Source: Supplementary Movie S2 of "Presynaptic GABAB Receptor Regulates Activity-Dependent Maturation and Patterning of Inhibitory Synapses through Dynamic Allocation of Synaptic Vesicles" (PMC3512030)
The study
The authors film developing axons of cortical inhibitory (GABA-releasing) basket interneurons in mouse brain slice cultures, and test what GABA signalling through presynaptic GABA-B receptors, and actin, do in the formation of inhibitory synapses.

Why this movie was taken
It is part of the basic description of wild-type axons, and the untreated reference for later movies of manipulated cells. Parvalbumin (PV) interneurons in a PV-ires-Cre cortical slice were transfected at equivalent postnatal day 14 with Cre-dependent synaptophysin-GFP (syn-GFP), which marks pools of synaptic vesicles, and TdTomato, which fills the axon. Only syn-GFP is shown, as white on black in a single panel; bright spots are syn-GFP puncta, which the authors use as a proxy for potential synaptic contact sites. Two-photon imaging at about day 18; each frame is a maximum projection of a Z-stack. One frame per minute; the printed clock runs from 0 to 49 min. No scale bar is visible.

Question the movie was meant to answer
How do individual syn-GFP puncta along the axons behave over tens of minutes, in presence, position, size and brightness?

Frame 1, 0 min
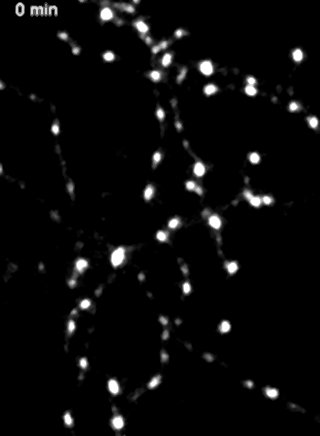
Parvalbumin basket cells are building their inhibitory axon arbors here. Each thin axon forms boutons along its length, where it can release GABA onto the cell bodies and proximal dendrites of neighbouring neurons. Synaptophysin sits in the synaptic vesicle membrane, so syn-GFP gathers wherever vesicles pool. Work on other axons shows that such pools are not sealed: motors carry vesicle packets along microtubules, boutons exchange vesicles with the shaft, and actin helps to hold or move them. GABA released by the axon can also act back on its own GABA-B receptors. The later movies disturb that signalling and actin; this one asks how much puncta change when left alone.

At about equivalent day 18, the axons already carry many vesicle pools, strung like beads along curving branches. The pools are very unequal: large, intense puncta, probably established boutons, alternate with dim, small ones and with faint stretches of shaft that may hold vesicles in transit or nascent sites. Some puncta touch, as in the cluster of three in the close-up, and could be separate boutons or a pool dividing or merging. The rounded gap that the axons skirt may hold an unlabelled cell body, but the targets are not visible. Syn-GFP alone cannot prove a functional synapse, and one frame cannot tell stable puncta from transient ones. The brightest look saturated, which could hide changes in their content.

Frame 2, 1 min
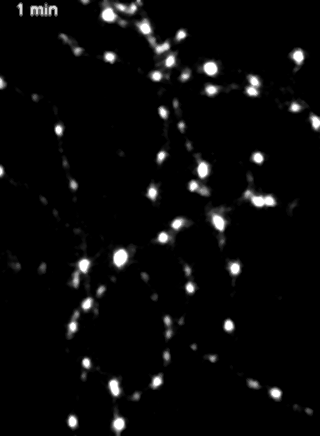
Over this first minute the axons keep their large vesicle pools in place, while the small, dim pools between them are already changing. Every bright punctum can be matched to its earlier self; they shift together by a similar small amount, which is slice drift rather than boutons moving along axons.

The fainter syn-GFP is less settled. An elongated streak near the branch crossing has drawn into a compact spot, the smooth trail leading into one large bouton has become patchier, and several dim spots along the upper right axon have nearly faded. In the cluster of three, the two brighter puncta now touch more closely while the third has dimmed, so vesicles may be passing between them, though a small tilt or focus change could look the same.

This fits mobile vesicle packets moving through the shaft between better-anchored pools, perhaps held by actin or synapsin. One interval cannot separate transport from focus or noise in such weak signals.

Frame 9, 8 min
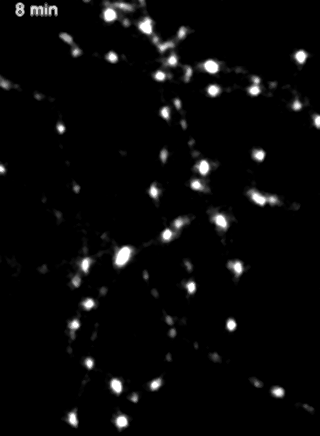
Over these seven minutes the axons keep nearly all their bright boutons at fixed sites, but the amount of syn-GFP at some of them changes, so a stable position does not mean fixed content. In the cluster of three, the outer punctum dims within about a minute and stays dim, while the middle one later stretches into its fainter inner neighbour until the two read as one elongated pool. The earlier tightening of the bright pair was therefore not the start of their merger.

In the stacked pair on the upper right axon, the upper punctum shrinks over several minutes while its partner persists. A punctum on the central descending axon also fades.

Vesicles are probably leaving or being redistributed faster than they are replaced, though a slight focus change could contribute. Along the shafts, faint threads and spots come and go between minutes, consistent with small packets in transit, but they cannot be followed reliably from bouton to bouton.

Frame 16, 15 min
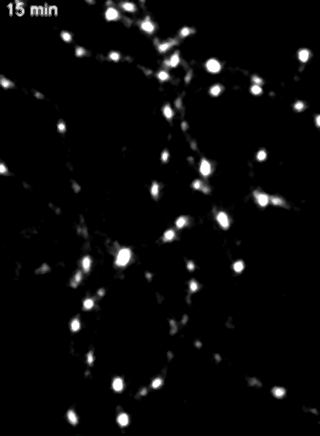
Most boutons hold their sites, but the axon shows much less syn-GFP at one bright, isolated vesicle pool on the lower right. That pool is bright at 9 min, drops by more than half by 10 min, flickers over the next minutes with partial recoveries, and is a dim remnant by 15 min. Neighbouring puncta stay bright, so this is not a shared focus loss. Its vesicles may have dispersed into the shaft, but no departing packet can be followed. The pool has tended to brighten in the minutes when most others dim, including before its drop, as expected of a punctum near one edge of the imaged depth. It may therefore have slipped partly out of the stack rather than emptied; without the axon fill, the two cannot be separated.

Elsewhere syn-GFP redistributes locally. Below a large right-hand bouton, a small punctum that had paled to a smear separates again by about 10 min, making the pair two-lobed as at the start. In the former cluster of three, the elongated pool becomes rounder while the outer punctum partly recovers, then spreads again. The faded spot on the central descending axon is compact and brighter again. So the earlier dimming was not steady loss: pools may refill or recondense within minutes.

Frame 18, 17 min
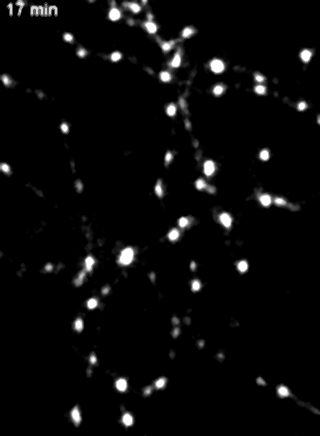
The axons keep every large vesicle pool in place over these two minutes, while syn-GFP between and beside the pools rearranges from minute to minute. In the former cluster of three, the outer pool first spreads into a dimmer, elongated patch at 16 min. By 17 min it has resolved into a compact bright spot with a faint tail pointing away from its large neighbour, which barely changes. Part of the pool probably recondensed while other vesicles spilled into the shaft, although the tail might also be a small packet arriving.

On the lower right axon, a short streak of syn-GFP lengthens into a thread that reaches a bright bouton. Vesicles are probably passing along this shaft, but their direction cannot be read. The central descending punctum dims at 16 min and partly recovers by 17 min, so its earlier ups and downs may include focus flicker as well as real refilling. The isolated lower-right pool that dropped near 10 min stays barely detectable while its neighbours are bright, which fits either an emptied site or one lying just outside the imaged depth.

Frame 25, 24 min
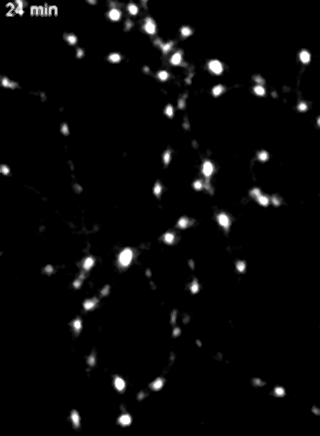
The axons again hold their large vesicle pools in place, while syn-GFP shifts to the other side of one of them. In the former cluster of three, the outer punctum's tail is gone by 18 min, leaving it compact; faint specks farther along the shaft could be departing vesicles, but they cannot be followed. From about 19 min a shoulder grows on the opposite side of the central pool as the outer punctum dims and spreads, and by 24 min the shoulder is a distinct lobe. The pool that had rounded up is therefore dividing again. Vesicles may have passed through it from one side to the other, or new ones may have arrived along the thin thread that now reaches the lobe from the isolated bouton nearby.

The upper punctum of the stacked pair weakens again, while its partner stays bright. Many puncta dim together at 21–23 min and most then partly recover, more likely from focus than from synchronous vesicle loss. In those same minutes, and at 19 min, the pool that faded on the lower right becomes visible again, dim and diffuse, then fades as the others recover. This opposite behaviour suggests that the bouton still holds some vesicles but lies near the other edge of the imaged depth, so its earlier fading is not good evidence of dispersal.

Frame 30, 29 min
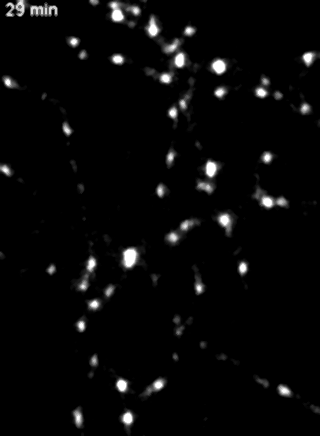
The axons keep their large vesicle pools in place, but vesicles spread between neighbouring sites instead of settling into new ones. In the former cluster of three, the new lobe loses its compact shape within a minute and, after a brief partial regrouping, is a faint haze on the thread side by 29 min. The outer punctum meanwhile spreads, then recondenses. The apparent division at 24 min was therefore transient and did not establish a lasting new pool.

Below the large right-hand bouton, the brighter lobe of the two-lobed punctum dims from about 27 min until both lobes are similar, probably because vesicles even out between them; the large bouton beside them stays bright. On the far right, the lower punctum becomes diffuse by 27 min and only partly regathers, while threads beside it change path from minute to minute. Small pools thus seem loosely held, perhaps by weaker actin or synapsin tethering, though thread direction and focus effects remain unresolved.

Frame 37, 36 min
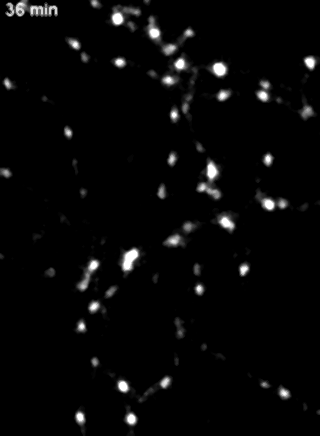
The axons still keep their bright boutons, but now even the largest left-hand bouton reshapes its vesicle pool. It lengthens, with fluctuations, from about 31 min and reads as two touching lobes by 36 min; saturation hides how much syn-GFP shifted.

This interval also gives the best hint yet of traffic between sites. The isolated bouton above the former cluster of three grows a shoulder at 30 min, then a thread bends toward the cluster at 31 min, and by 32 min only a faint spot remains along that path. A small packet probably travelled toward the cluster, although no lasting pool forms there.

At the bottom, a bouton's tail separates into a compact spot by 32 min, then stretches into a beaded thread, so a separate packet need not become a lasting bouton. On the far right, syn-GFP links two boutons at 34–35 min before the lower pool spreads again. The large right-hand bouton begins to taper toward its shaft from about 35 min, perhaps as vesicles join or leave it there. The isolated left punctum is only a haze at 36 min, but it has flickered throughout and the whole field has dimmed slowly since about 18 min, so bleaching or focus may explain this as well as vesicle loss.

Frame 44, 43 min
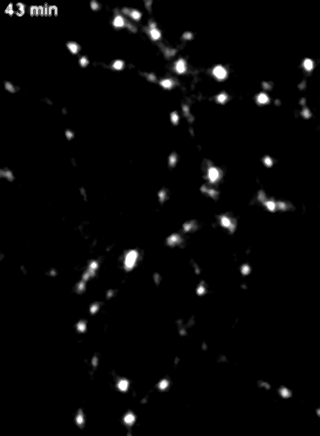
The axons still anchor their large vesicle pools while weaker pools gather and disperse close to one another. Near the upper branch crossing, one punctum that had been spreading and regathering spreads from about 39 min into a smear, while a nearby streak of syn-GFP condenses into a bright spot by 42–43 min. Many puncta dim together at 40–41 min and then recover, probably a focus change. The smear stays spread at 43 min, so its vesicles have probably loosened along the shaft, whether or not any have left. The faded lower-right pool flickers faintly into view at 41–42 min while others are dim, again behaving like a bouton near the edge of the imaged depth.

The largest left-hand bouton looks like one elongated pool again from 37 min, so its two lobes were a temporary rearrangement, not a lasting division. In the former cluster of three, the thread-side lobe reforms as the outer punctum spreads; this site seems to collect vesicles repeatedly without keeping them.

On the shaft leading to the large right-hand bouton, separate spots join into a continuous thread at 38 min, and the bouton's pool draws out toward that thread at 38–39 min. Both fade by 40 min, partly with focus, and a weak shoulder is back by 43 min. Vesicles may be joining or leaving the bouton there; their direction remains unproven.

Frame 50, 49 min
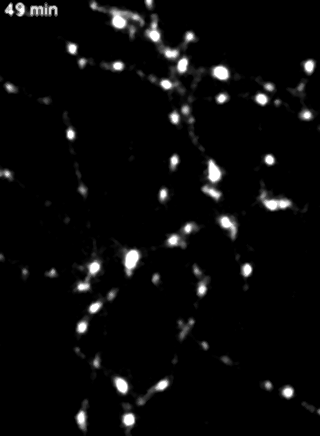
The axons end the 49 minutes with their large vesicle pools where they began, while smaller pools and shaft vesicles keep rearranging. Nearly all puncta and threads brighten together at 44 min, by about a third, and stay brighter; this step is more likely refocusing or a changed imaging setting than synchronous refilling, so shape is the safer evidence here.

The large right-hand bouton's shoulder becomes a bright, tapered extension of the pool by 47 min, in line with the beaded shaft thread, so syn-GFP is now drawn out at the same place for a second time. This fits vesicles joining or leaving the bouton through that shaft. The bouton below it on the right also extends a long tail from 44 min, and faint segments between it and the next bouton at 44–47 min suggest vesicles strung along the connecting shaft. In the former cluster of three, the outer punctum recondenses while the thread-side lobe thins again.

Near the upper crossing, the smear gathers into a compact spot from about 45 min, so spreading there is reversible. The spot that had condensed nearby spreads into threads by 48–49 min. The lower-right pool stays almost absent although the field is bright again.

Left alone, these axons thus combine anchored boutons with small pools that split, merge and recondense within minutes, probably by exchange through the shaft. Whether any of these pools forms a working synapse remains untested here.

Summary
Parvalbumin axons distribute synaptic vesicles among boutons through their shafts. In other axons, microtubule motors carry transport vesicles, actin supports short hauls of recycling vesicles, and synapsin helps retain pools (PMC7578807); none of these is visible here. From 0 to 49 min, the large syn-GFP pools almost all kept their sites, apart from shared slice drift, while smaller pools and shaft vesicles rearranged within minutes. One bright, isolated pool on the lower right dropped sharply between 9 and 10 min and was a dim remnant by 15 min. It flickered back faintly at 19, 21–23 and 41–42 min, when other puncta were dimmer, so movement out of the imaged depth may explain some or all of its loss. In the former cluster of three, two puncta elongated into one pool by 8 min, a lobe formed by 24 min, thinned to a haze by 29 min, and re-formed by 43 min. The largest left-hand bouton was two-lobed at 36 min but a single pool again at 37 min. Around 31–32 min a packet probably travelled toward the former cluster. The large right-hand bouton's pool drew out toward its shaft at 38–39 min and again by 47 min. Anchored boutons thus probably exchange vesicles with a mobile shaft population.

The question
Partly answered. Most bright puncta persist in place: of 39 bright at the start, 37 are still visible at 49 min. One of the other two drifted off the edge of the field; the second is the lower-right pool, whose fate is unresolved. So the movie does not prove that any bright punctum lost its vesicles for good. Size and brightness vary more than position, and small puncta split, merge, fade and recondense, as the former cluster shows at 0, 8, 24 and 36 min. No new, isolated bright punctum clearly formed and lasted. Saturation hides changes in the brightest puncta. Shared dips near 21–23 and 40–41 min, a slow dimming from about 18 min and a shared step up at 44 min make brightness changes in dim puncta unreliable. Lifetimes beyond 49 min are unknown. Synaptic function was not tested.

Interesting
First, the lower-right pool brightened when most other puncta dimmed, both before and after its drop, as expected if it lay near the opposite edge of the imaged depth. Its disappearance may therefore say little about vesicle anchoring, although it stayed almost absent when the field brightened at 44 min, so real loss is not excluded. Confidence is fairly high for the opposite behaviour and moderate for the depth explanation. A deeper stack with the TdTomato fill and an active-zone marker would show whether the bouton remained and whether it emptied.

Second, the thread-side lobe beside the former cluster formed, dispersed and formed again at about the same place. In hippocampal slice cultures, too, most non-persistent GABAergic boutons reappear at the same axonal position, over hours (PMC3693093). The shaft may have a local trap, such as a microtubule end or weak adhesion site, that catches vesicles without stabilizing them. Confidence is moderate for the recurrence, low for the mechanism. Microtubule and gephyrin labels with faster imaging could test it.

Third, the largest bouton briefly became two-lobed, then single. It may contain several vesicle clusters that move apart and rejoin, although tilt or saturation could contribute; confidence is low to moderate. Unsaturated super-resolution imaging, or photoactivating one lobe, could test for separate clusters and mixing.

